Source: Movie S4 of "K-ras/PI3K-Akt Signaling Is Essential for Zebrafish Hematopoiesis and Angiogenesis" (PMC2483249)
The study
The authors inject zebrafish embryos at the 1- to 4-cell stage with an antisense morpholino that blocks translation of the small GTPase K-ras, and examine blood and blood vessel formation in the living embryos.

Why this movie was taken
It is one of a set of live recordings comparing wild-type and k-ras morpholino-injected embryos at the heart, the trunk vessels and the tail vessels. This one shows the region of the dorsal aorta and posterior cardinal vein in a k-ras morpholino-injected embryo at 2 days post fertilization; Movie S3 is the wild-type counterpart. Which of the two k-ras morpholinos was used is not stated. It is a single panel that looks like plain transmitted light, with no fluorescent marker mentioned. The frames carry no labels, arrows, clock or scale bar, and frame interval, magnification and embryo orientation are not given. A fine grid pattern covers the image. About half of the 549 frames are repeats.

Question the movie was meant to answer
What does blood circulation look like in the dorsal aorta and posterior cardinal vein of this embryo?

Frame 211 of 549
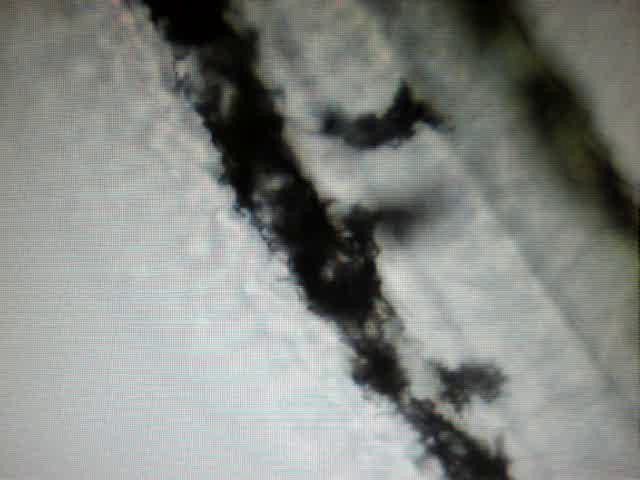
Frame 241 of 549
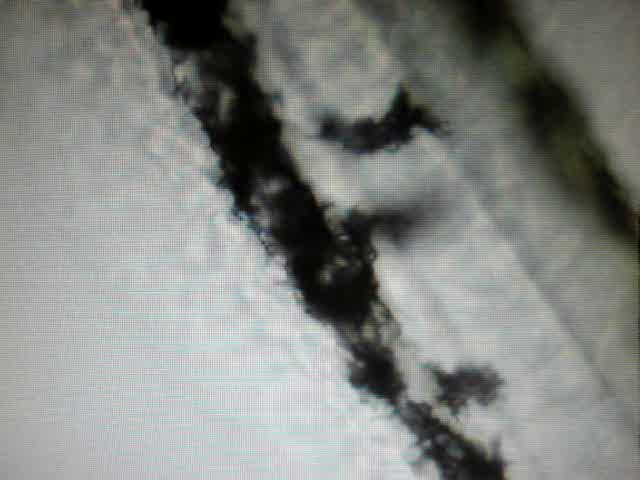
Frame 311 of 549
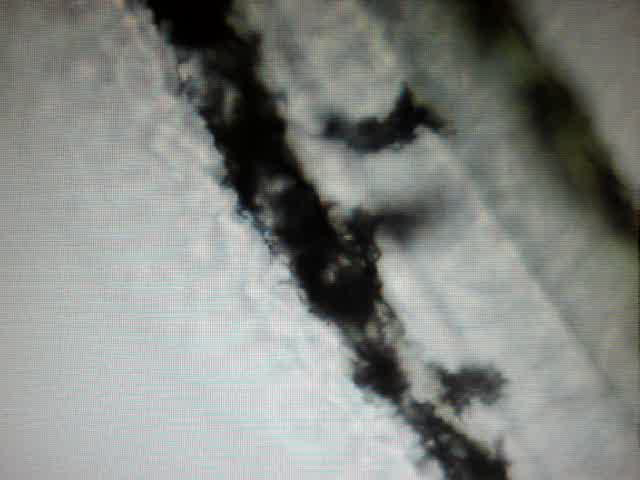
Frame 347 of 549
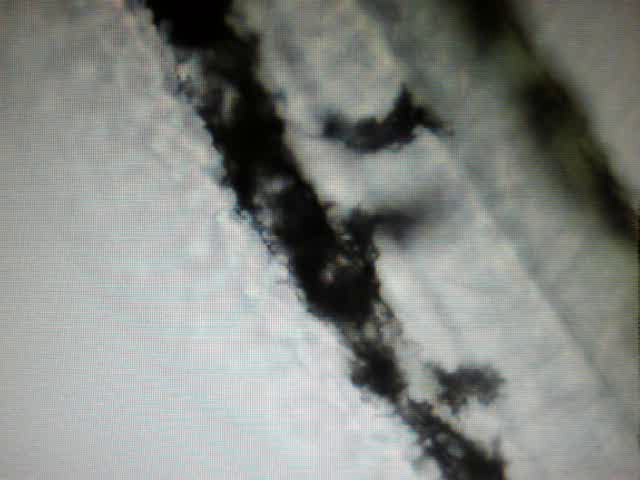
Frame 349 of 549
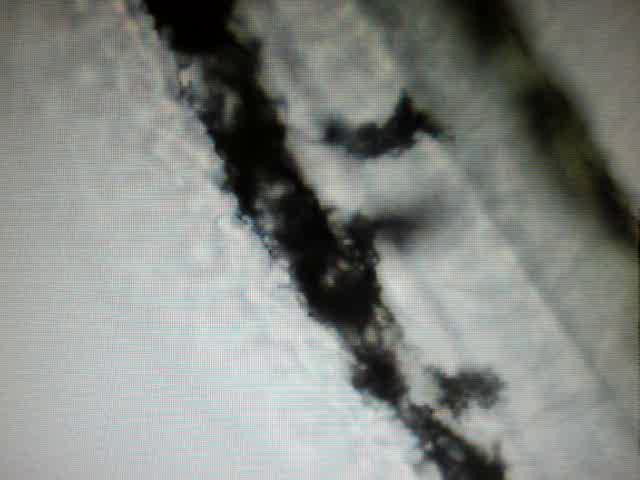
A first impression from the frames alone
Neighbouring intersegmental vessels run in opposite directions, so artery-vein assignment seems to have happened despite the morpholino. Seen in frames: cells descend in one vessel (frames 242-250, 265-272, 295-302) and climb in its neighbour (271-278, 317-325). Established: intersegmental vessels sprout first from the aorta and some are later joined to the cardinal vein. Inference: angiogenic sprouting, lumen opening, dorsal connection and venous remodelling reached a working state in at least these segments. This is notable because Ras is expected to act downstream of VEGF receptors, so a vessel defect might have been predicted. Residual or related Ras proteins could explain it. Directions rest on few passages and sparse image sampling.

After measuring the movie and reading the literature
Opposite flow in two side vessels despite K-ras knockdown
In one zebrafish embryo injected to block K-ras and carrying few blood cells, cells ran down one between-segment vessel (9 passages) and up another (3 passages), the same mixed pattern as in the one normal embryo filmed for comparison.

Several tests the full claim needs could not be run. The movie has no artery or vein marker, the dorsal link is not imaged, the likely cardinal vein lies behind pigment, and knockdown in this embryo is unmeasured. What follows is about flow direction in two vessels of one embryo.

The embryo has so few red cells that single cells can be followed. The file repeats images; 112 usable pictures remain. In the left vessel, 9 of 14 cells seen on the dorsal limb are followed one picture later by a cell on the limb crossing the notochord; none goes the full way back. Five have no follower, and two small upward offsets of about 10 px remain unexplained. In the right vessel, 3 of 4 cells at the notochord's upper border are followed by one higher up, one of the three weakly, and none goes down. The order is far from chance in the left vessel; in the right it rests on two strong events. The first reader's observation therefore holds, except that the right vessel is seen only above the notochord and that the two vessels may not be neighbours.

The same analysis of the wild-type trunk movie finds aorta and cardinal vein opposed, and one side vessel flowing down and another up, with a third unresolved. So the pattern is the normal one. The morphant tail movie showed no side-vessel passage, but sensitivity there was not tested.

A working circuit is the simplest account: cells leave by one side vessel and return by another. Lumen is implied by passing cells; dorsal link, sprouting history and venous remodelling are inferred. The visible axial vessel is probably the aorta by the lean of the side vessels, and no opposite axial stream was found. An abnormal return of the left vessel into the aorta is thus not excluded; the event-timed checks did not settle it.

The paper reports reduced circulation, normal axial vessels and disorganized intersegmental vessels, many still spanning the trunk; I found no mention of direction. The reported circulation defect affects 76% of injected embryos. Nothing follows here about whether Ras is dispensable. Mixed and often alternating arteries and veins are the rule in wild type, and embryos deprived of red cells by other morpholinos still form both, with an excess of veins. The finding is real, expected and small: a known pattern seen once in a new knockdown. A useful test is to count venous vessels with endothelial markers in K-ras mutants or morphants with verified knockdown.

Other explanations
1. Mis-linked cells or sparse sampling: left about 3%, right about 8%. For: one position per image; 5 of 14 and 1 of 4 appearances have no follower; two small upward offsets in the left vessel; the right rests on 2 clear passages. Against: lag asymmetry in opposite senses.

2. Left vessel empties into the aorta, an abnormal loop: about 10%. For: its visible track ends on the axial vessel that I read as aorta; no second, opposite axial stream was found in the morphant at any offset, although the same method finds it in wild type. Against: pigment covers the expected vein. Undecided: axial cells just downstream one image later in 0.56 of 9 events against 0.44 otherwise; a window at (215,113) on the far side shows more signal one image later, p about 0.02 by shift, chosen after seeing the data, and not seen when timed from the dorsal limb.

3. The axial vessel is the cardinal vein flowing headward: about 20%, compatible with the main explanation. For: beside ventral pigment. Against: limb lean, taper, position at the notochord.

4. Venous flow without full venous cell identity: quite possible, not separable here; published for red-cell-poor embryos.

5. Weak or partial knockdown: quite possible; not measurable in this movie. Residual or related Ras cannot be separated from it.

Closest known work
Nearest: PMC6294260 (passages opened). Embryos without red cells (gata1 or tif1-gamma morpholinos) still form venous and arterial intersegmental vessels, with more than half venous and incomplete vein lining; 70-80% of veins are flanked by arteries; fate largely complete by 40 hours. Same: mixed vessel types in an embryo short of red cells. Differs: gene knocked down; marker-based identity and counts.

PMC6737902 (passages opened): balanced arteries and veins with imperfect alternation in wild type at 6 days. Same: mixed types on one flank. Differs: no K-ras knockdown.

PMC8205915 (not opened, opening of abstract only): grb2b mutant and secondary sprouts; a lead only.

PMC2483249 (source, opened): vessel structure and cell number, not direction.

Left as new: only that opposite flow is seen in two vessels of one k-ras morphant. Two searches for K-ras in zebrafish vessels found no report of it.

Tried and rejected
A third vessel midway, from dark spots at (426,133) in 379-380 and 526: bright-dark pair at a pigment edge in 379-380, so movement artefact. Spots at 541-548: end-of-clip camera movement. Opposite axial flow in the morphant: searched at twelve offsets, none found; pigment covers the likely vein, so absence is not shown. Left-vessel cells joining the axial stream: not settled. Neighbour status from spacing: wild-type spacing about 210-230 px, but the wild-type notochord appears about 1.7 times wider in pixels, so the morphant gap could be one or two segments. Third wild-type vessel: no clear direction (r 0.055).

